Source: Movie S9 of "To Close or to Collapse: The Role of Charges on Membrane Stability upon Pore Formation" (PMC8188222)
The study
The authors make giant unilamellar vesicles (GUVs, cell-sized synthetic lipid bilayer vesicles, no living cells) from neutral and negatively charged lipids, perturb the membrane with electric pulses or with detergent, and test how lipid charge and ions in the medium affect membrane stability.

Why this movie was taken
It belongs to the detergent experiments, done without any electric field. A negatively charged GUV of POPC:POPG (1:1) is incubated with Triton X-100 (1 mM final concentration) in the presence of 3.5 mM CaCl2. The membrane carries the red fluorescent lipid DPPE-Rh (0.1 mol% according to the movie legend), so brightness reports labelled lipid; smaller vesicles enclosed in the GUV are labelled too. Single panel, epifluorescence, shown in grey. The printed clock is in seconds from the start of observation, not from detergent addition, and runs from 0.0 to 58.2 s. No scale bar is visible; the GUV is initially about 50-60 µm across.

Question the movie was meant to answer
How does a charged membrane respond to detergent over time when calcium is present?

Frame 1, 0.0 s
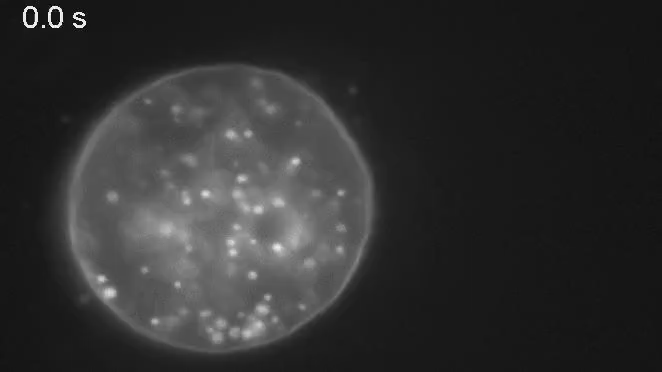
The system is a synthetic bilayer, about half of it neutral POPC and half negatively charged POPG, held together by hydrophobic packing rather than by any cytoskeleton. Repulsion between PG headgroups is normally softened by cations, and calcium can bind and bridge these lipids, which in other work makes the headgroup region of POPC:PG bilayers less mobile at neutral pH (PMC9775051). Triton X-100 partitions into such a bilayer, first adding area, then favouring curved edges and pores, and finally carrying lipid off into mixed micelles. Whether a pore reseals or runs away depends on edge tension, the energetic cost of an open rim, and the experiment asks how a charged membrane with calcium present handles that challenge.

In the focal plane the vesicle still looks intact: DPPE-Rh traces a continuous rim with no gap, and the enclosed labelled vesicles remain inside, many of them gathered near one edge. One plane cannot rule out an opening above or below it. The rim is nearly round but gently flattened along one flank, so the membrane is probably not under high tension; detergent insertion may already have added some area, although a single frame cannot show that. Since the clock does not start at detergent addition, this is not necessarily an untreated state. The hazy interior glow likely comes from out-of-focus membrane, including internal vesicles, rather than free dye.

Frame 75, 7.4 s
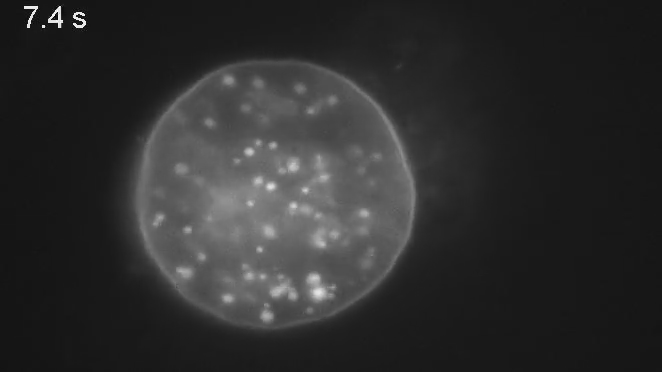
The vesicle is now losing membrane and enclosed volume together while its rim stays unbroken in the focal plane. Its diameter falls steadily by about 7%, without a sudden jump. If it is roughly spherical, that means about 14% less apparent area and 20% less volume in 7.4 s. Any area added by inserted Triton is therefore being outpaced by lipid removal, probably into mixed micelles or small fragments. Volume can fall this fast only if solution escapes through one or more pores, either too small or brief to resolve or lying outside this plane.

Labelled material is probably leaving on one flank. A faint haze appears beyond the leading side of the vesicle from about 1-2 s and thickens about threefold by 7 s, while the surroundings below the vesicle do not brighten. This fits expelled lipid or small vesicles out of focus, although no single vesicle is seen crossing the rim. The internal vesicles still in focus rearrange inside. The vesicle's sideways travel is probably drift in the surrounding fluid. So far this charged membrane shrinks rather than bursts; calcium may help limit pore growth, but this movie alone cannot show that.

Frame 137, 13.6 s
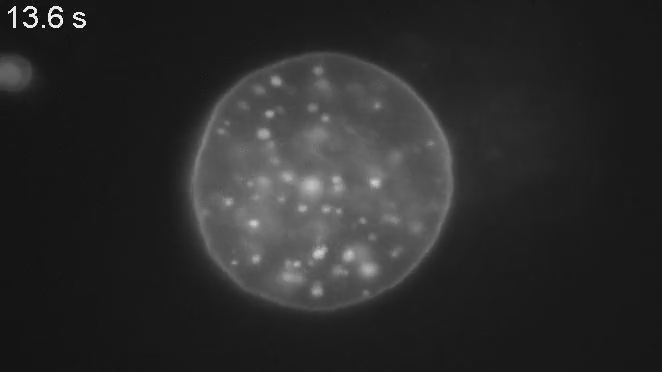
The bilayer keeps losing area and enclosed volume at close to its earlier pace, and it is becoming more evenly round. Mean diameter falls by about 5-6% over 6.2 s without stopping. If the vesicle is near-spherical, that is roughly 10-12% less area and 15% less volume. Shallow bends and flattened stretches pass along the rim, as expected for a soft, low-tension membrane carrying some excess area, then largely smooth out by about 11-13 s. Probably Triton-driven lipid removal is using up that slack faster than solution can leave, so tension may be rising a little.

Expulsion on the leading flank probably continues. The haze there peaks beside the membrane near 9 s, then thins close to the rim while it spreads farther out and turns grainy, as expected if labelled lipid or small vesicles are carried away from the GUV. The DPPE-Rh rim stays continuous in focus and the internal vesicles reshuffle without a visible crossing, so the exit itself is not seen. Another labelled object drifts into view in the same direction, supporting bulk flow as the cause of the travel.

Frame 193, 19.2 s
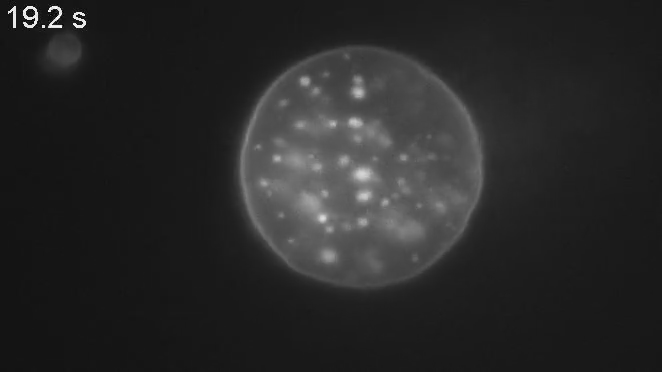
A large pore now probably comes into view, which explains how the vesicle has been emptying. When focus leaves the equator at 15.0-15.8 s, a rounded patch poor in DPPE-Rh lies on the leading flank, with a cluster of internal vesicles seen through it. Small labelled vesicles also come into focus just outside the same flank, scattered where the haze was. The simplest reading is a micrometre-sized opening away from the usual plane, wide enough for enclosed vesicles to pass, so that the haze was largely expelled vesicles and lipid out of focus. The rim of the pore and an actual crossing are not resolved, and some outside vesicles could have been there already.

Meanwhile the bilayer keeps shrinking at its steady pace. Its diameter falls by about 6-7% in 5.6 s; for a sphere, that is roughly 13% less area and 18% less volume. Back in focus, the equatorial rim is intact and nearly round, with slight dents, and many vesicles remain inside. Edge tension around the opening would squeeze solution out, while Triton lowers that tension enough to delay closure, and the membrane is not tearing open.

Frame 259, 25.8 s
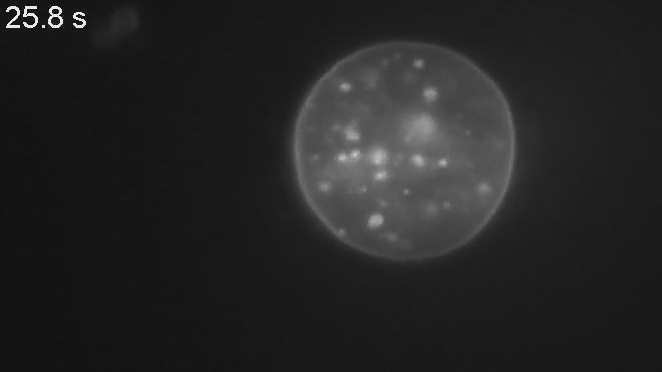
The bilayer keeps dissolving without bursting. The diameter falls steadily by about 8-9% in 6.6 s, at nearly the same pace as before; for a near-sphere, that is roughly 17% less area and 23% less volume. The DPPE-Rh rim does not brighten as it contracts, so labelled lipid is probably leaving rather than being concentrated or folded up, as expected if Triton carries it into mixed micelles.

The flattened stretches and dents seen around 21 s smooth into an almost perfect circle, so solution escape and lipid loss stay nearly matched, with area perhaps now catching up with the slack.

Fewer internal vesicles are in focus, although retained vesicles should be crowded into the smaller volume. Expulsion through the out-of-plane pore or detergent dissolution would explain that, but the pattern switches near 24-25 s as focus seems to shift, so the loss is unproven. No vesicle is seen crossing the rim, and the outside haze is fainter, so this interval adds no new evidence of expulsion.

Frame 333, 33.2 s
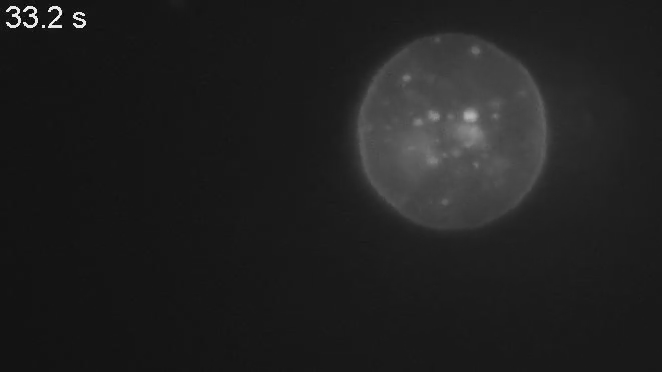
The bilayer keeps dissolving. Its mean diameter falls by about 12% in 7.4 s, or, for a near-sphere, roughly 23% less area and a third less volume. Diameter now shrinks slightly faster than before, yet area is lost at almost the same absolute rate as at the start, somewhat under 2% of the original area per second. That does not fit lipid leaving in proportion to the exposed membrane, which would slow as the vesicle shrinks. Loss concentrated at the edge of the pore, where Triton favours the curved rim, or limited by detergent supply would fit better. Solution keeps escaping.

The balance between area and volume is no longer perfect: the near-circle gains shallow flats and blunt corners, clearest around 32 s. Volume is probably leaving a little faster than area, keeping the membrane slack and giving no sign of tension before rupture.

The DPPE-Rh rim stays continuous in focus but dims, as do many internal vesicles, which become fewer in focus by 33.2 s. Label or lipid loss fits, but bleaching or defocus could contribute. Several recognisable vesicles persist and draw closer together as the compartment contracts. The haze beyond the leading flank thickens slightly again, possibly expelled lipid, yet no crossing vesicle is resolved.

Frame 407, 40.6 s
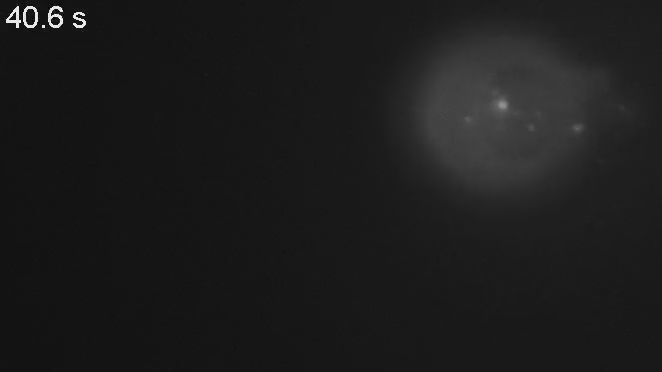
A large, long-lived pore is open in the bilayer, and the vesicle is emptying through it. As focus leaves the equator from 34.0-34.4 s, a rounded patch lacking DPPE-Rh surrounds a cluster of internal vesicles near the leading flank. Most vesicles seen against this patch then travel outward faster than the GUV itself drifts, and by 36.8 s many have reached that flank. One starts well inside the outline at 37.8 s and lies just beyond it by 40.6 s. By then only a few remain in focus, with a trailing wisp of label and scattered vesicles outside. A label-poor membrane domain could also look dark, but this outflow makes a pore far more likely.

The patch spans roughly half the blurred vesicle width. It was probably open before it came back into view, since a similar patch with vesicles outside it was seen on this flank at 15.0-15.8 s.

Edge tension probably squeezes solution out, while Triton keeps that tension too low to reseal the pore quickly. Yet the pore does not run away: the rest stays rounded and shrinks further, perhaps helped by calcium, though defocus makes its size and dimming uncertain.

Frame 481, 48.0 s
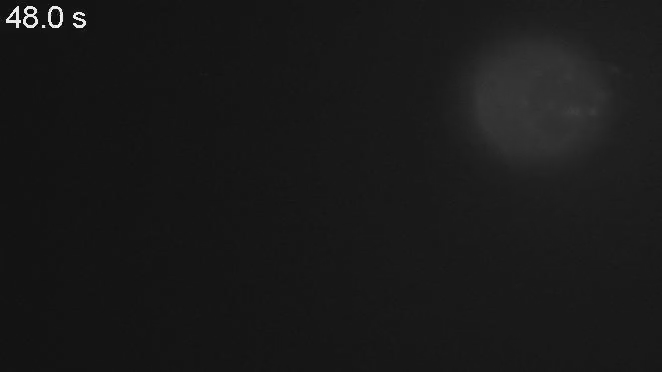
The bilayer keeps emptying through the same large pore while it dissolves. Labelled internal vesicles move toward and past the flank carrying the DPPE-Rh-poor patch faster than the GUV itself drifts. One can be followed throughout: it lies about two-thirds of the way from centre to rim at 41.6 s, reaches the edge near 42.8 s and is clearly outside by 44.4 s. Others follow in a string behind it, and more then appear within the patch. By 48.0 s only a few faint ones remain in focus near that flank.

The patch is again distinct at 46.8 s, spanning roughly half the blurred width. Its persistence as the vesicle shrinks means a pore lasting more than 10 s, whereas micrometre-sized pores opened by electric pulses in detergent-free GUVs usually last about 50 ms (PMC9710609). Triton probably keeps edge tension low, so closure is slow and membrane loss may offset it.

Apparent diameter falls by about 15-20%, roughly 30% of the area, and the remaining membrane stays rounded. Its dimming fits lipid loss, but defocus and bleaching could contribute. Calcium's role cannot be isolated here.

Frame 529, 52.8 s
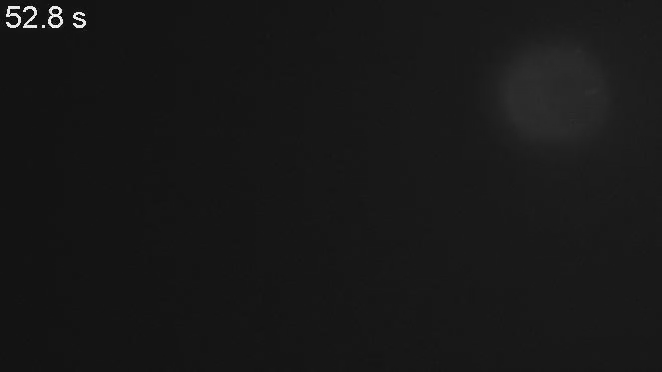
The remaining bilayer is shrinking proportionally faster, yet it stays rounded rather than tearing apart. Its blurred diameter falls by about a fifth in 4.8 s, which for a near-sphere is over a third of the area and about half the volume.

The pore stays open on the same flank. A DPPE-Rh-poor patch about 10-15% dimmer than the opposite side is present throughout, still spanning roughly half the width, so the opening narrows together with the vesicle instead of closing or running away. The few internal vesicles near it at 48.0 s drop out of view by about 50 s, and another single one appears over the patch at 52.4 s and moves toward that flank by 52.8 s. The compartment is probably almost emptied, although defocus or dissolution could also hide vesicles.

The rising fractional loss, with absolute area loss still fairly constant, is what would be expected if lipid leaves mainly at the pore rim, where Triton favours the curved edge. The dimming fits label loss, with bleaching and defocus contributing.

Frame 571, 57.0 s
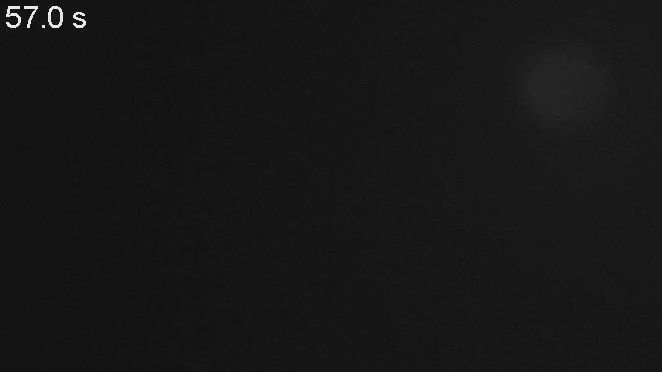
The bilayer is close to complete solubilisation, and what remains is still contracting as a rounded remnant rather than bursting. Its blurred diameter falls by about a fifth in 4.2 s. For a near-sphere that means roughly 35-40% less area and half the volume, so the high fractional loss seen in the last interval continues, with edges now too faint to say whether it accelerates.

One internal vesicle is in focus at 53.6 s, seems to shift toward the pore-bearing flank by 54.2 s, and is lost by 54.8 s. That fits a nearly emptied compartment, although its exit is not seen and it could have defocused or dissolved. The same flank stays dimmer than the rest at 57.0 s, consistent with a pore that has never resealed.

DPPE-Rh fades to near background, as expected if Triton disperses lipid into micelles, though bleaching and defocus may contribute. With calcium present, this charged membrane dissolves gradually over nearly a minute; without a calcium-free control here, calcium's role remains inferred.

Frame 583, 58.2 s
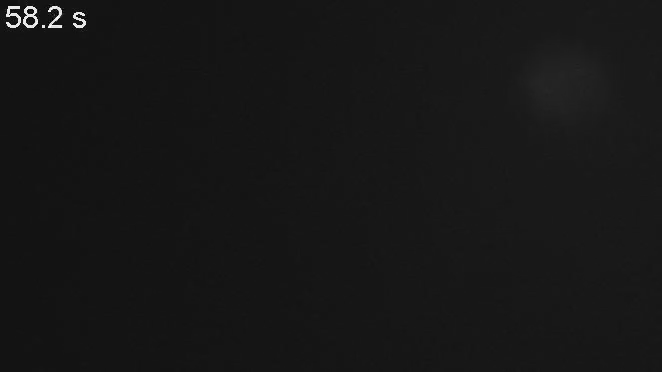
The bilayer keeps dissolving through the last interval described here, and a rounded remnant survives at 58.2 s, so solubilisation is not yet complete. Its blurred diameter falls by about 8-10% in 1.2 s, compatible with the preceding rate. DPPE-Rh dims gradually with no sudden collapse or fragmentation, as expected if Triton is still carrying lipid into micelles, although bleaching and defocus may contribute. Roughly a quarter of the starting diameter is left, which for a near-sphere is about 6-7% of the starting area.

The leading flank remains about 15% dimmer than the opposite side even as contrast fades, so the pore probably has not resealed, although its edge can no longer be outlined.

Overall, this charged membrane with calcium shrinks while emptying through a long-lived pore, rather than bursting. Low edge tension from Triton likely slows closure, while calcium bridging PG headgroups may prevent runaway opening; testing that requires the calcium-free comparison.

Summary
The GUV is a synthetic bilayer held together by lipid packing. Triton X-100 enters it, lowers the cost of an open edge and carries lipid into micelles. From 0 to 33.2 s the membrane shrinks steadily. Its diameter falls by about a third while the DPPE-Rh rim stays continuous in focus, shallow dents come and go, and solution must be escaping. Labelled haze builds up beyond the leading flank from the first 1-2 s. When focus shifts at 15.0-15.8 s, a label-poor patch, probably a pore, appears on that flank with small vesicles outside it.

From 34.0-34.4 s the patch is in view again, and internal vesicles stream outward through that flank. One is followed from inside the outline at 41.6 s to clearly outside by 44.4 s. The patch spans roughly half the vesicle width and shrinks with it, and the flank is still dimmer at 58.2 s, so the pore probably stays open for over 40 s. The remaining bilayer stays rounded and fades, with bleaching and defocus possibly contributing. At 58.2 s about a quarter of the starting diameter is left, and by 61.4 s about a sixth, barely above background.

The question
The movie answers this largely. This POPC:POPG membrane, with calcium present, shrinks progressively over about a minute without bursting or fragmentation (0.0, 19.2, 33.2, 52.8, 58.2 and 61.4 s). It empties through a long-lived pore (15.0–15.8, 34.4–40.6 and 41.6–48.0 s), although the pore rim itself is not sharply resolved. Steady lipid loss into micelles is inferred from shrinkage and dimming. The paper's Supplementary Movie 7 serves as a calcium-free comparison: a GUV of the same lipids and Triton concentration opens a macropore at 3.7 s that sweeps over much of its visible face within about a second and leaves fragmented membrane. This supports calcium limiting runaway opening, but it is one vesicle of each kind, and bridging of PG headgroups as the mechanism is not shown. The last trace of membrane is still faintly visible when the recording ends, and the time since detergent addition is unknown.

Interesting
1. The estimated area falls at a nearly constant absolute rate until about 33 s, and only modestly slower to the end, although the membrane available keeps shrinking. Lipid may leave mainly at a pore rim rather than across the whole surface. Confidence is low to moderate, because late edges are blurred. Fast confocal volumes, comparing area loss with rim length, would test it.

2. Many labelled internal vesicles remain bright through 33.2 s while the outer bilayer has lost over half its area. The outer membrane may take up detergent first and shield them, or lipid may be lost only at the pore. Their persistence is clear, the cause uncertain. Labelling inner and outer vesicles differently, with a detergent-permeation probe, would separate these.

3. The haze, the patch and the outflow share the flank facing the direction of travel. A detergent gradient or flow could position the pore there. Confidence is low: a neighbouring object drifts similarly, so bulk flow probably explains the travel. Tracer beads and reversed flow would test whether the pore changes side.

